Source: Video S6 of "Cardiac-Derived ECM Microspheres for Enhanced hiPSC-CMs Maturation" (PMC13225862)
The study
The authors make porous microspheres from decellularized pig heart extracellular matrix (dcECM) by electrospray, crosslink them with glutaraldehyde, seed them with cardiomyocytes differentiated from human induced pluripotent stem cells (hiPSC-CMs), and follow the cells for up to 8 months.

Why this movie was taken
It is one of a series of brightfield videos of hiPSC-CMs on dcECM microspheres, taken at intervals from day 30 to day 240; this one is day 90. No drug or electrical pacing is mentioned. The cells carry the calcium sensor GCaMP, but this is transmitted light with no fluorescent marker, so only shape, brightness and movement can be seen. Single field, no panels. The round bodies are microspheres, roughly 0.2 mm across when made. The methods give 100 frames per second on a temperature-controlled stage; the playback speed of this file is not stated, about half its frames are duplicates, and no clock or scale bar is printed.

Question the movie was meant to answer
At this culture age, is there any movement in the cell-microsphere culture, and if so where, how large, how regular, and how do different regions compare in timing?

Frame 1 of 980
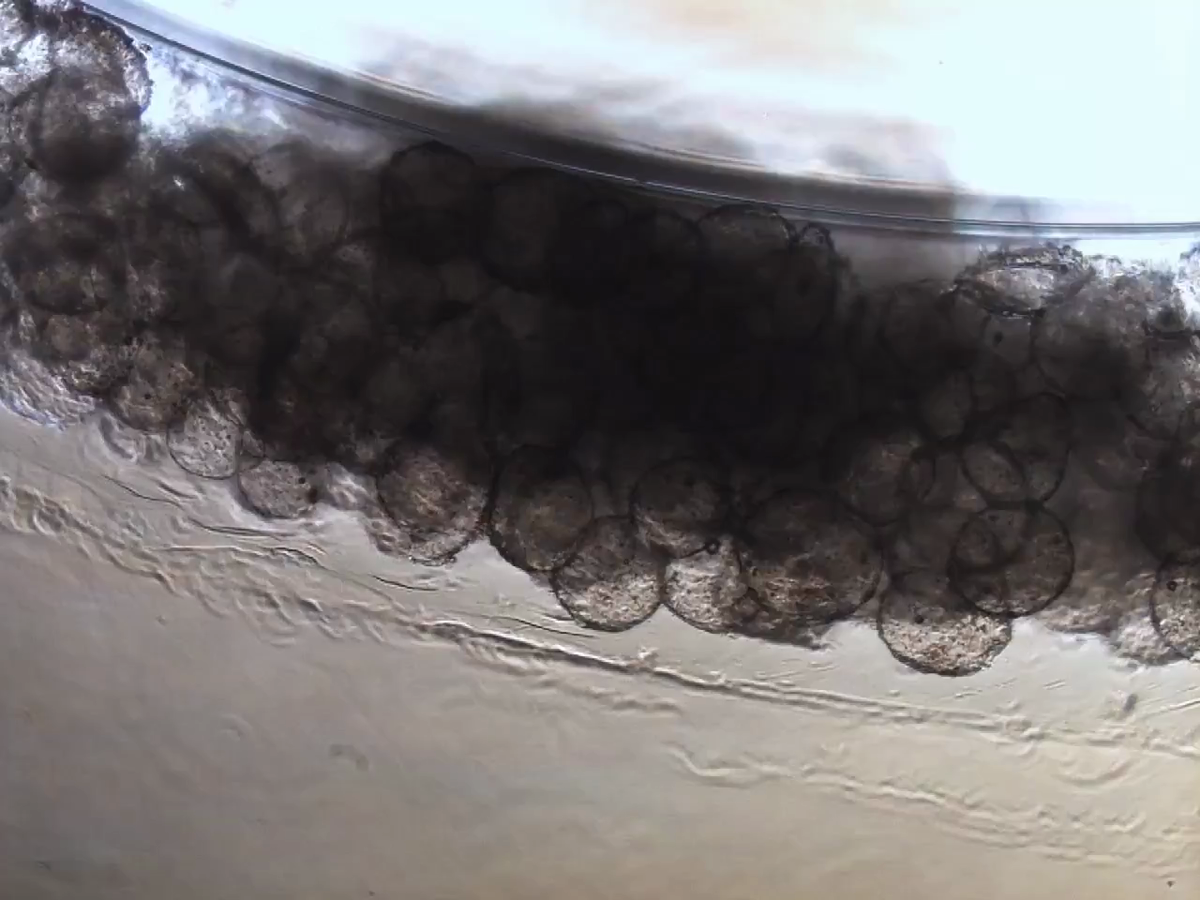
The system is a heart-like tissue built from human iPSC-derived cardiomyocytes on porous, crosslinked microspheres of decellularized pig heart matrix, now 90 days old. In hiPSC-CM cultures generally, the cells pace themselves: membrane currents and calcium cycling bring them to threshold, calcium enters and triggers further release from the sarcoplasmic reticulum, and the sarcomeres shorten. Gap junctions can pass the excitation between touching cells, while the matrix, which cannot contract, is pulled along and springs back. With no pacing or drug mentioned, any beat should be spontaneous. The movie asks whether the tissue moves, how regularly, and whether regions joined by cells or matrix move together.

At this moment the microspheres are packed into a thick, continuous band along what is probably the curved wall of the well. The core is nearly opaque because many layers of matrix and cells absorb and scatter light, whereas rounded microspheres at the free margin remain individually distinct. Their granular, rough surfaces fit attached cells, but brightfield cannot separate cells from matrix texture. Such close contact could allow mechanical and perhaps electrical coupling. One frame cannot show whether the tissue is contracted, relaxed or quiescent; it serves as the reference position for later movement.

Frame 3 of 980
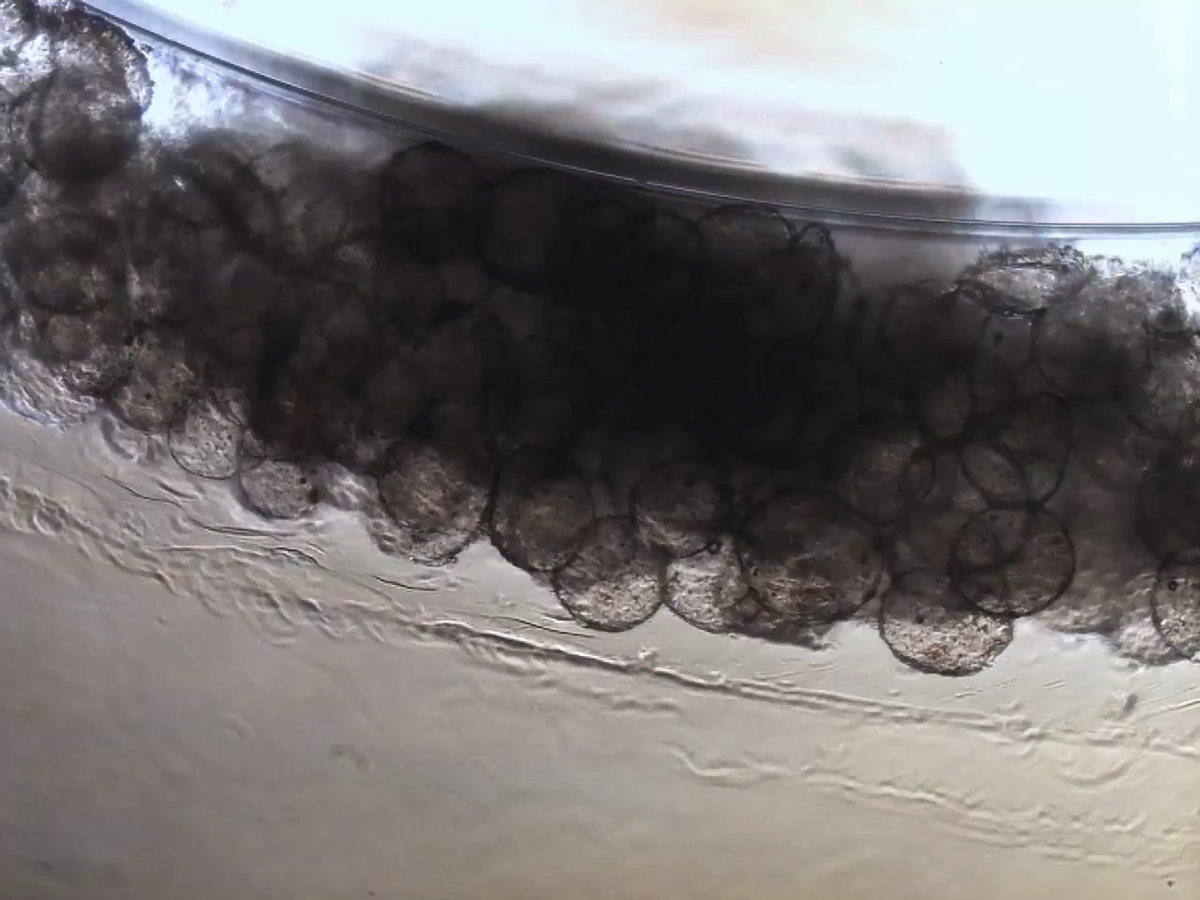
The tissue shows no resolvable contraction over this interval. The microspheres in the dense core, those against the wall and those along the free margin keep their outlines and contacts. Spheres along the margin and at the far end do shift together by about 1% of a diameter while the dish floor holds still. That could be the end of an earlier relaxation, but one small step cannot show it. The brightness change beyond the wall lies outside the tissue, so it says nothing about the cells.

This does not mean the cardiomyocytes are quiescent. In hiPSC-CMs generally, a twitch takes hundreds of milliseconds to develop and relax, and shortening lags the electrical upstroke while calcium is released and binds troponin. Because the playback speed is unknown, how much of that cycle two frame steps cover is unknown too. The cells could be resting between beats, or starting a contraction still too small to displace the stiff, crosslinked matrix. Rhythm and timing between regions cannot be judged yet.

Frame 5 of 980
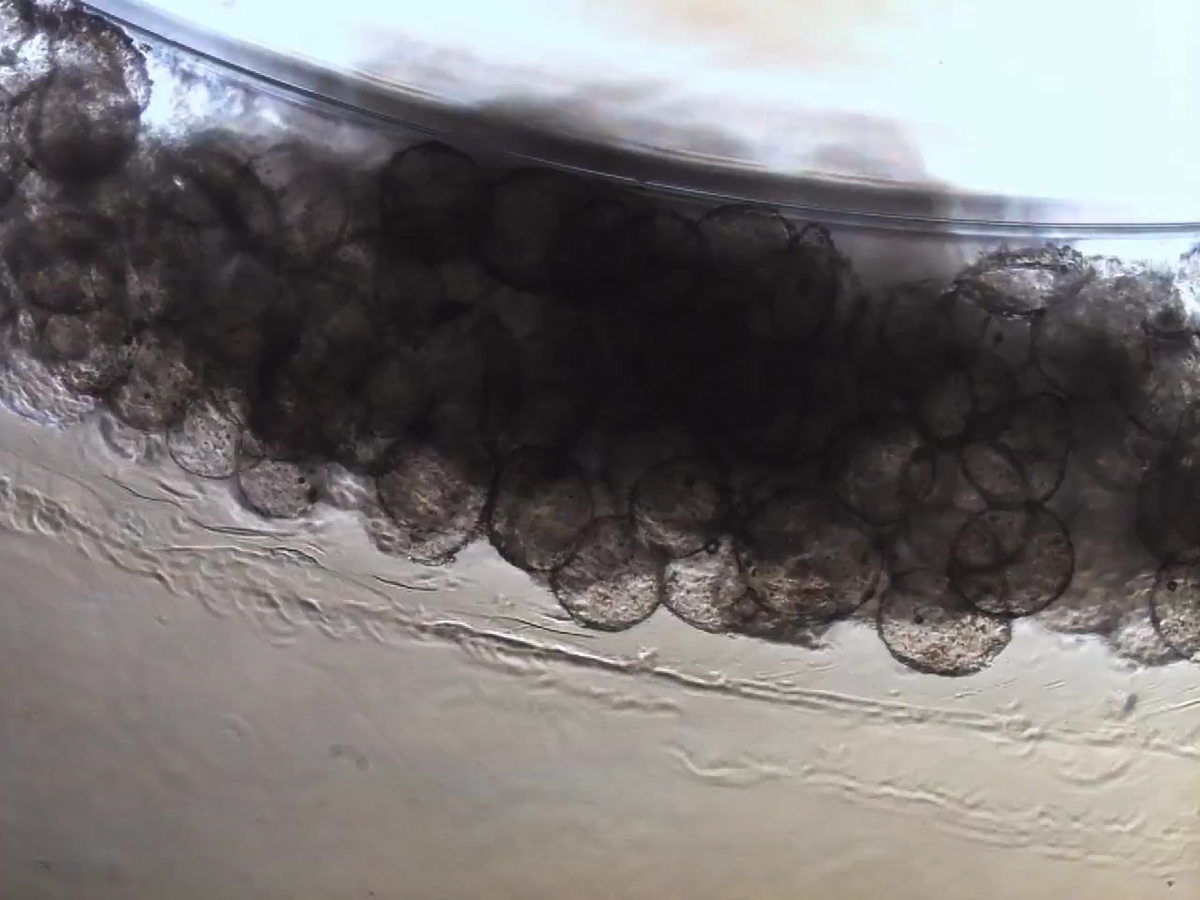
The tissue still shows no definite beat, but microspheres along the free margin and at the far end move again, back over the small shift just seen. They sit a little over 1% of a diameter farther along the band in a common direction, while the marks on the dish floor hold still. Microspheres in the dense core and beside the wall show less displacement.

A shared offset with little change in microsphere shape would fit early cardiomyocyte shortening elsewhere in the band, pulling the passive matrix along, with the margin freest to follow. That is a guess: slow settling after an earlier beat would look the same, and slight fluid motion could also nudge loosely held microspheres. A twitch should make the displacement grow and then reverse, so cardiomyocyte contraction is not yet established, nor is any timing between regions.

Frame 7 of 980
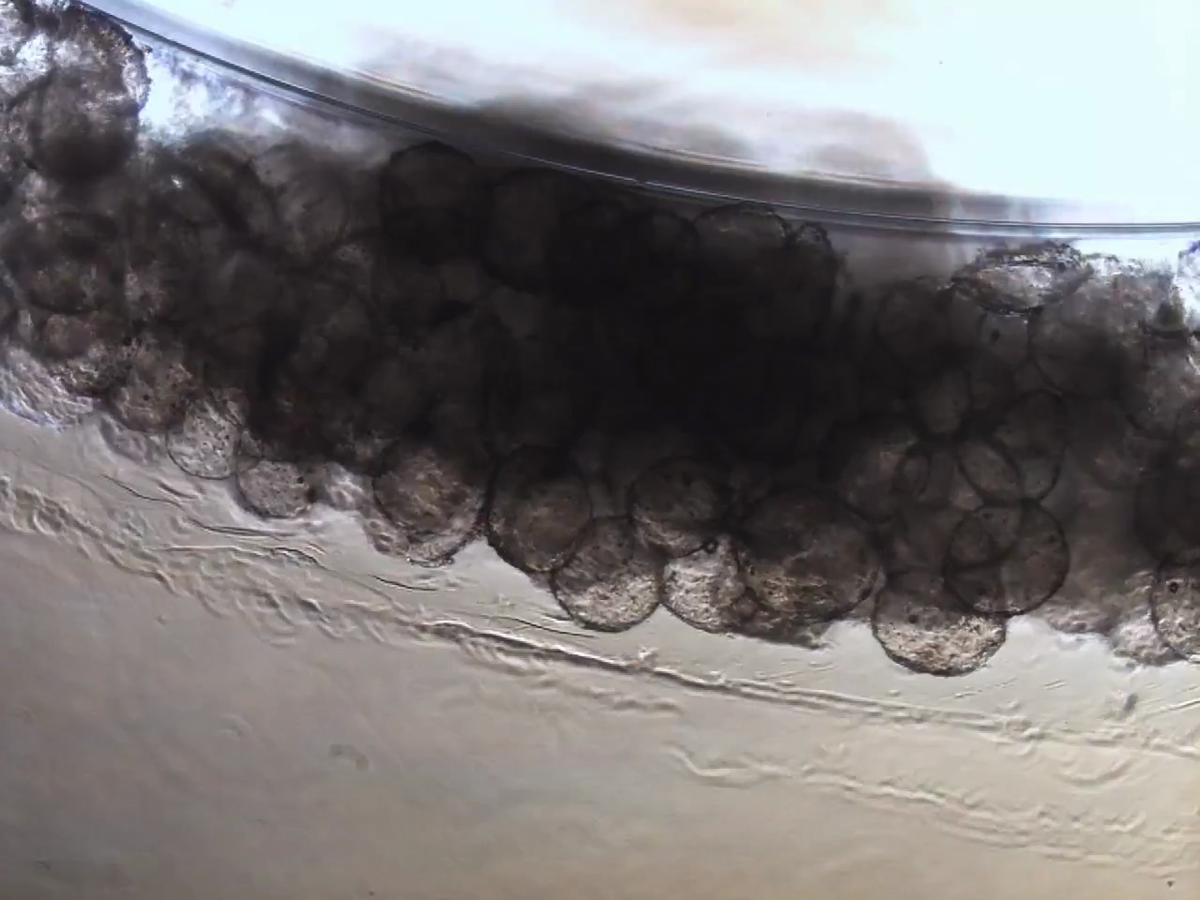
The tissue is now clearly displaced, most likely by a spontaneous cardiomyocyte beat, so the suspected motion is real. Beside the dense core, a cluster of overlapping microspheres has moved toward the core by 4–5% of a microsphere diameter, some 9 µm if they are still about 0.2 mm across. The flattened microsphere near the wall follows by about 3%.

The microspheres keep their outlines while moving, which suggests that cells in or near the core are pulling the stiff matrix along rather than squeezing each sphere. The displacement is largest in the cluster but not confined to it: microspheres along the margin across the core, and those at the far end of the band, shift the same way by roughly 1–2%. The dish floor stays fixed, which argues against stage drift, and the gradient argues against the band simply sliding as one block. Spheres across the core move away from it, so at this moment the tissue is not converging on one centre. Without recoil yet, the beat is unconfirmed.

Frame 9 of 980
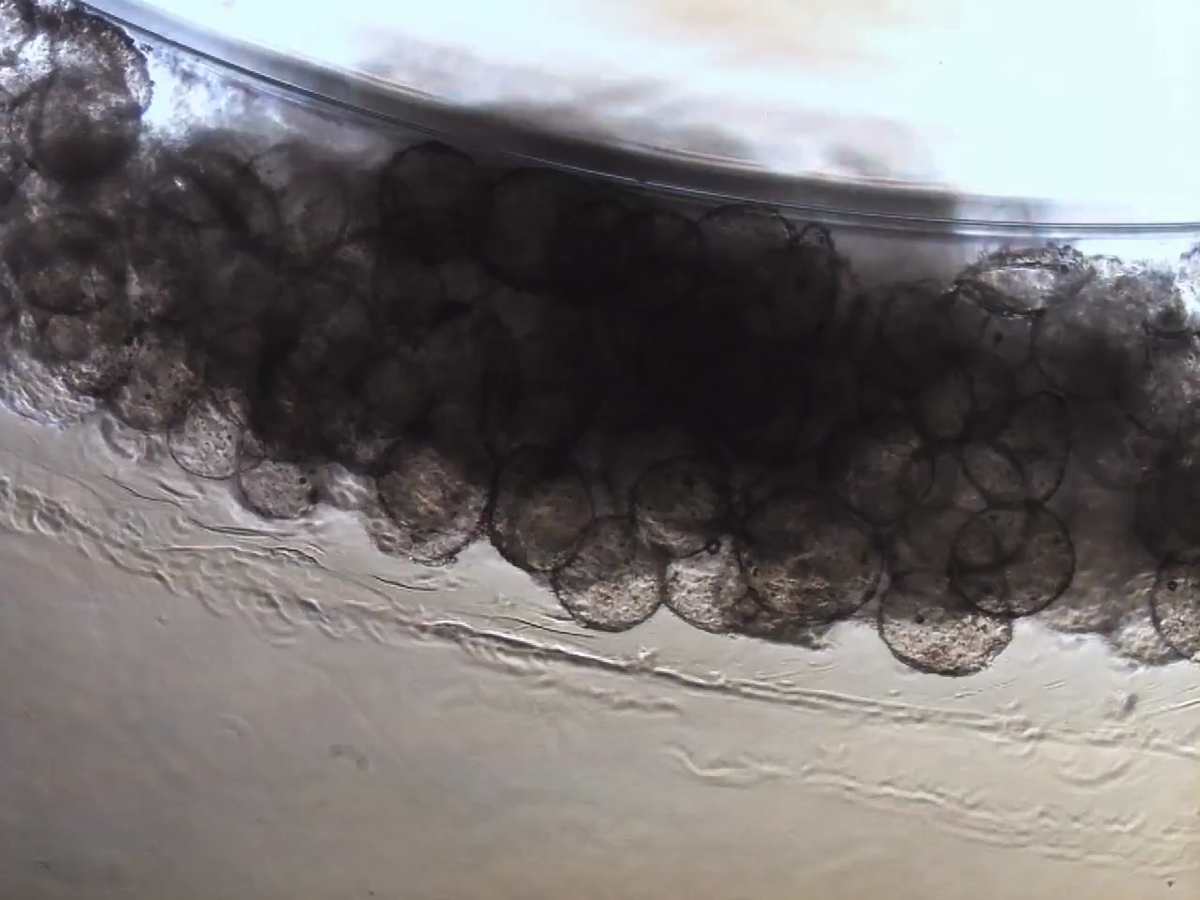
The displaced tissue has reversed, most likely because cardiomyocytes are relaxing and letting the stretched or compressed matrix spring back. The cluster beside the core and the flattened microsphere near the wall move away from the core. The lowest microsphere at the margin travels farthest, roughly 5% of its diameter (about 10 µm if still near 0.2 mm), so the return is at least about as large as the earlier inward pull. The floor marks stay fixed. A back-and-forth excursion makes a spontaneous beat much more likely than drift, although one cycle cannot establish rhythm.

The return involves the whole band: microspheres across the core and along the free margin come back by 2–3% of a diameter, and those at the far end by about 2–3% as well. Contacts probably transmit part of this recoil, but a second contracting region releasing its own pull could produce it too. Shared movement therefore shows mechanical linkage, not necessarily electrical coupling.

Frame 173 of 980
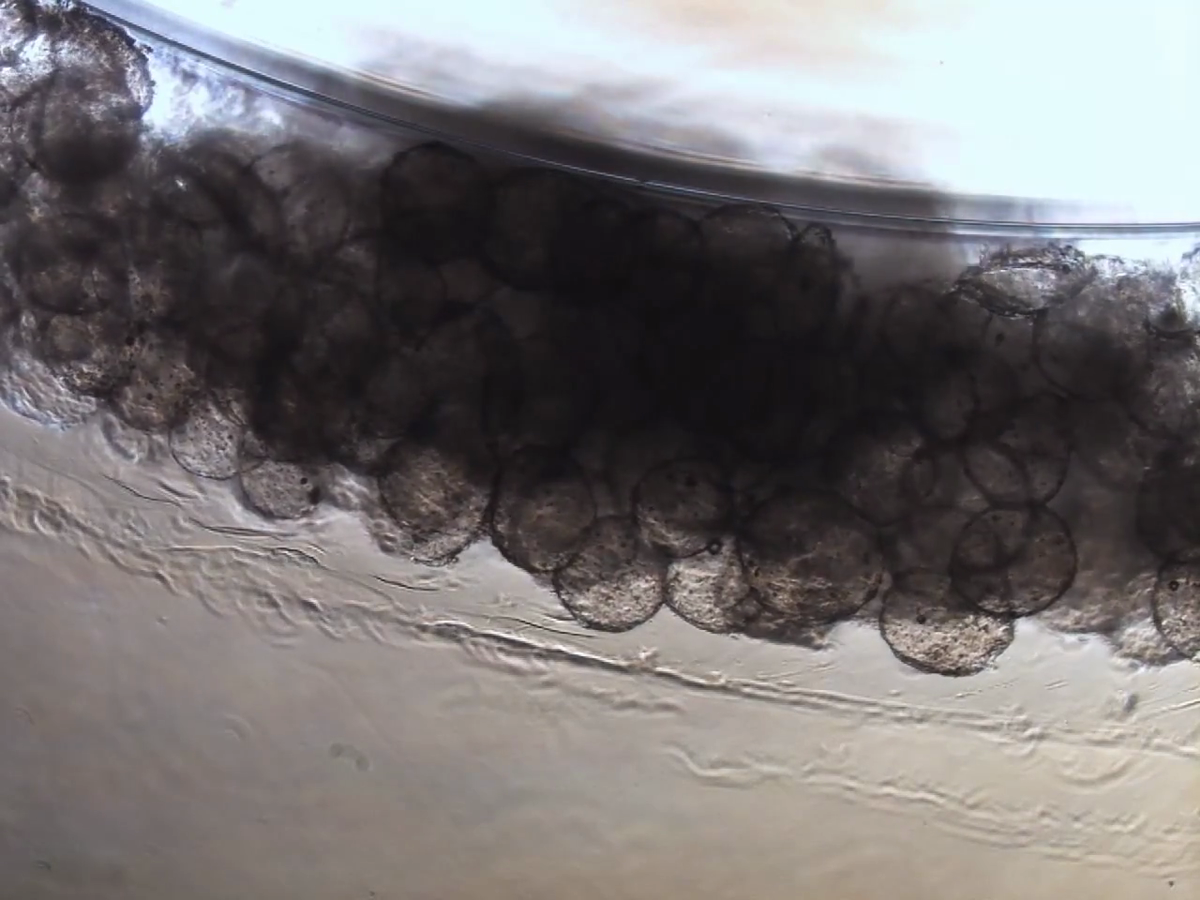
The cardiomyocytes have kept up a regular beat of about 22 cycles since the last note, and the tissue itself has not visibly remodelled. The microspheres keep their neighbours, contacts and outlines. Resting spheres sit about 1% of a diameter farther along the band, but the floor marks creep too, so most of that is field drift. At peak the cluster beside the core is pulled toward it by about 8% of a diameter, then returns. This recurrence supports spontaneous beating, with the crosslinked matrix recoiling elastically rather than yielding.

A cycle takes seven to eight frames. At 100 frames per second that would be under 80 ms per beat, implausibly fast for hiPSC-CMs, so the file is probably accelerated or subsampled and a rate in seconds cannot be read. Because successive beats are caught at different phases, regions can still be compared. The cluster and its core-side neighbour start first. Spheres farther along the margin and at the far end reach half their 2–3% excursion about a tenth of a cycle later. That order fits excitation spreading from the cluster's side, though slow mechanical transmission could contribute.

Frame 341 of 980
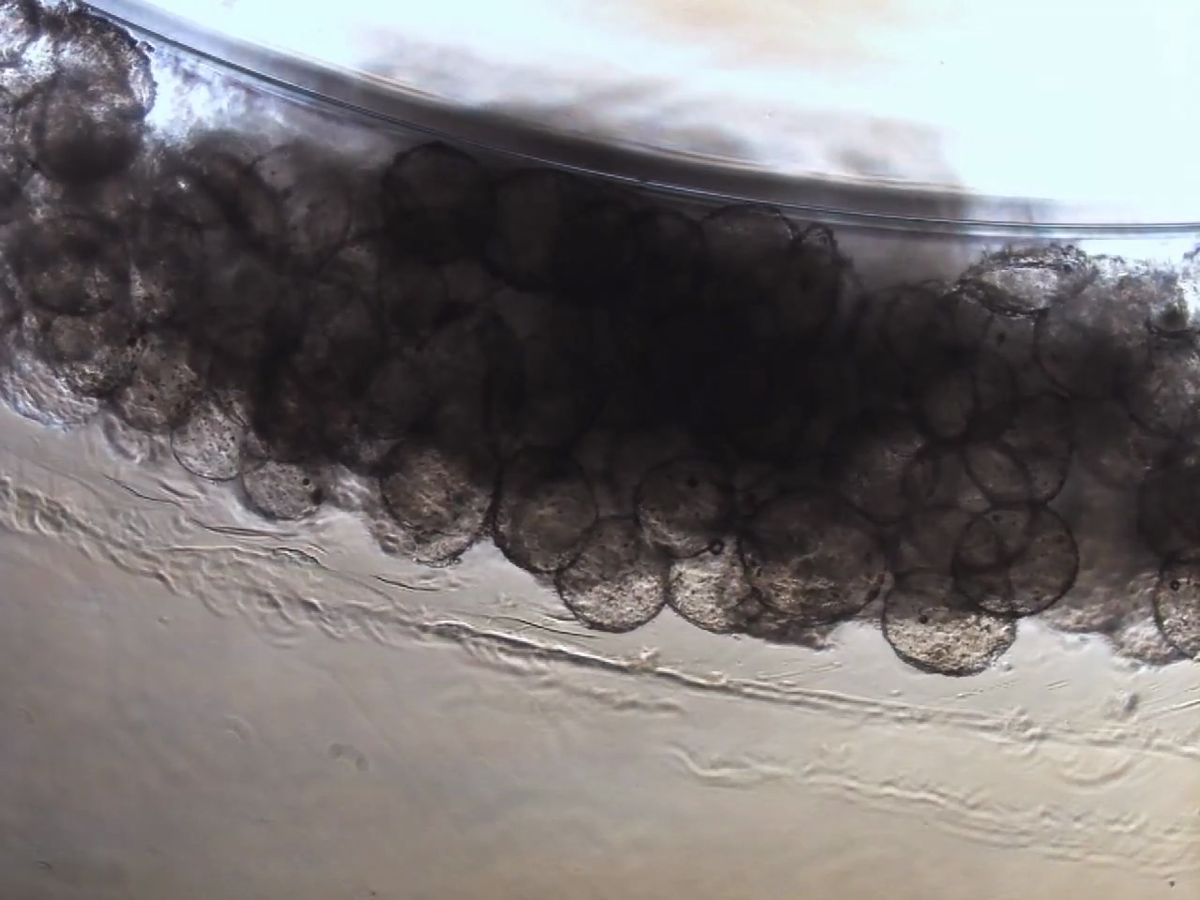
The cardiomyocytes are still beating, about 22 more cycles with no dropped beat, and the tissue has not visibly reorganised. Resting microspheres keep their neighbours, outlines and contacts. They sit about 2% of a diameter farther along the band than at the start, but the floor marks account for more than half of that, so it is mostly field drift and not migration or compaction.

In the latest beat the overlapping cluster is pulled toward the core by about 9% of a diameter and is back by the next distinct image, at an unchanged seven-to-eight-frame rhythm. The beat before, caught at two moments, shows a sequence. The cluster first moves in while the margin spheres beyond its core-side neighbour move about 1% toward it, so the two sides converge. Those spheres then swing the other way, along with the rest of the band, as the cluster starts to let go. A passive band tugged from one place would not be expected to reverse like this; a second, later pull from cells farther along is more likely.

A small dark body has also come free of the lowest margin microsphere and is moving slowly outward over the dish floor, either a particle or a detached cell.

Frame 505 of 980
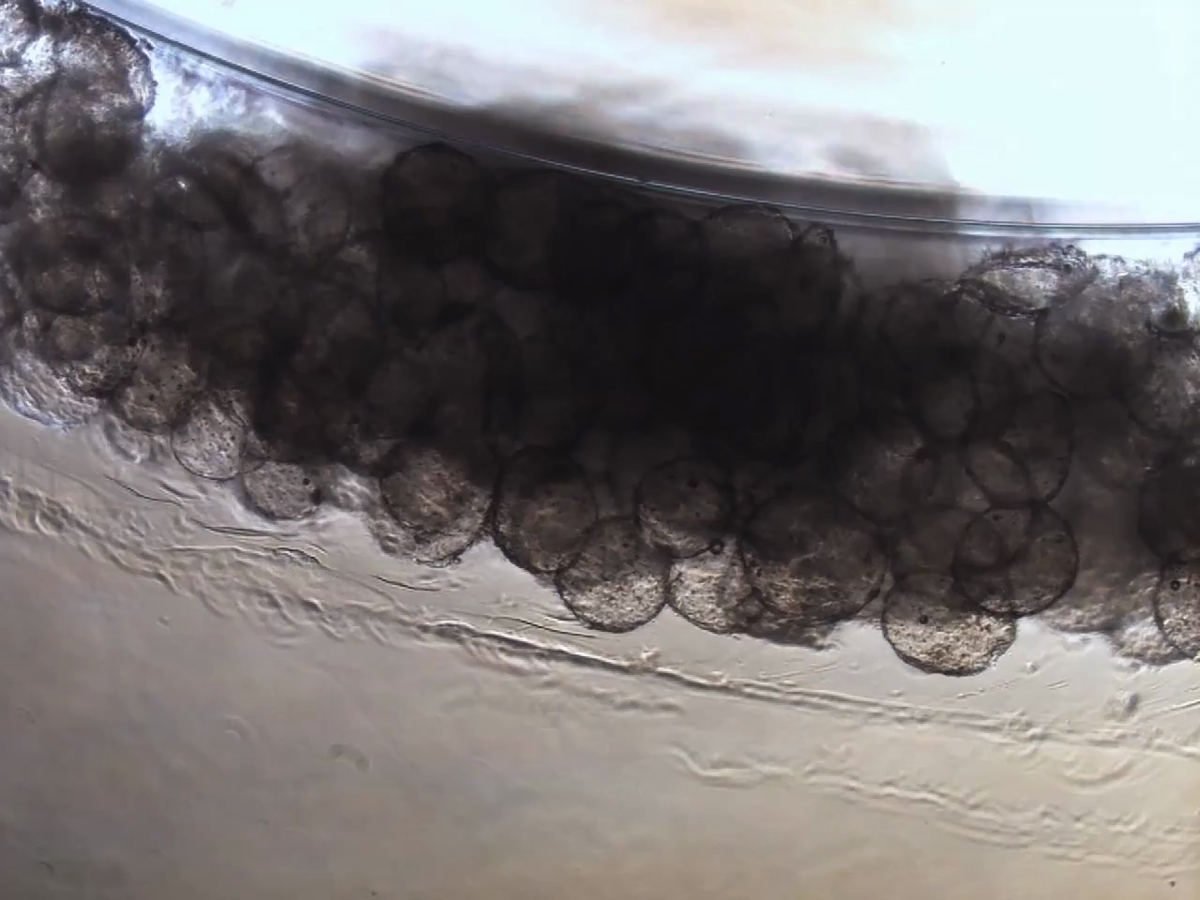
The cardiomyocytes are still beating, and the tissue returns to almost the same resting arrangement after many more cycles. The overlapping cluster beside the core and the free-margin row sit within about 1% of a microsphere diameter of their earlier places, with the same neighbours. Contraction has therefore caused no visible creep, slippage or compaction, which fits a crosslinked matrix that stores the pull elastically and gives it back.

In the latest beat, the lower microsphere of the cluster is pulled toward the core by roughly 7–8% of its diameter, then is back one frame later. Its upper neighbour and the flattened microsphere near the wall shift less, so their overlap changes briefly: the tissue shears between microspheres and does not move as a rigid block. Probably the pulling cells attach unevenly, or contact with the wall restrains the upper ones. The larger excursion need not mean stronger contraction, because sparse sampling could have missed earlier peaks.

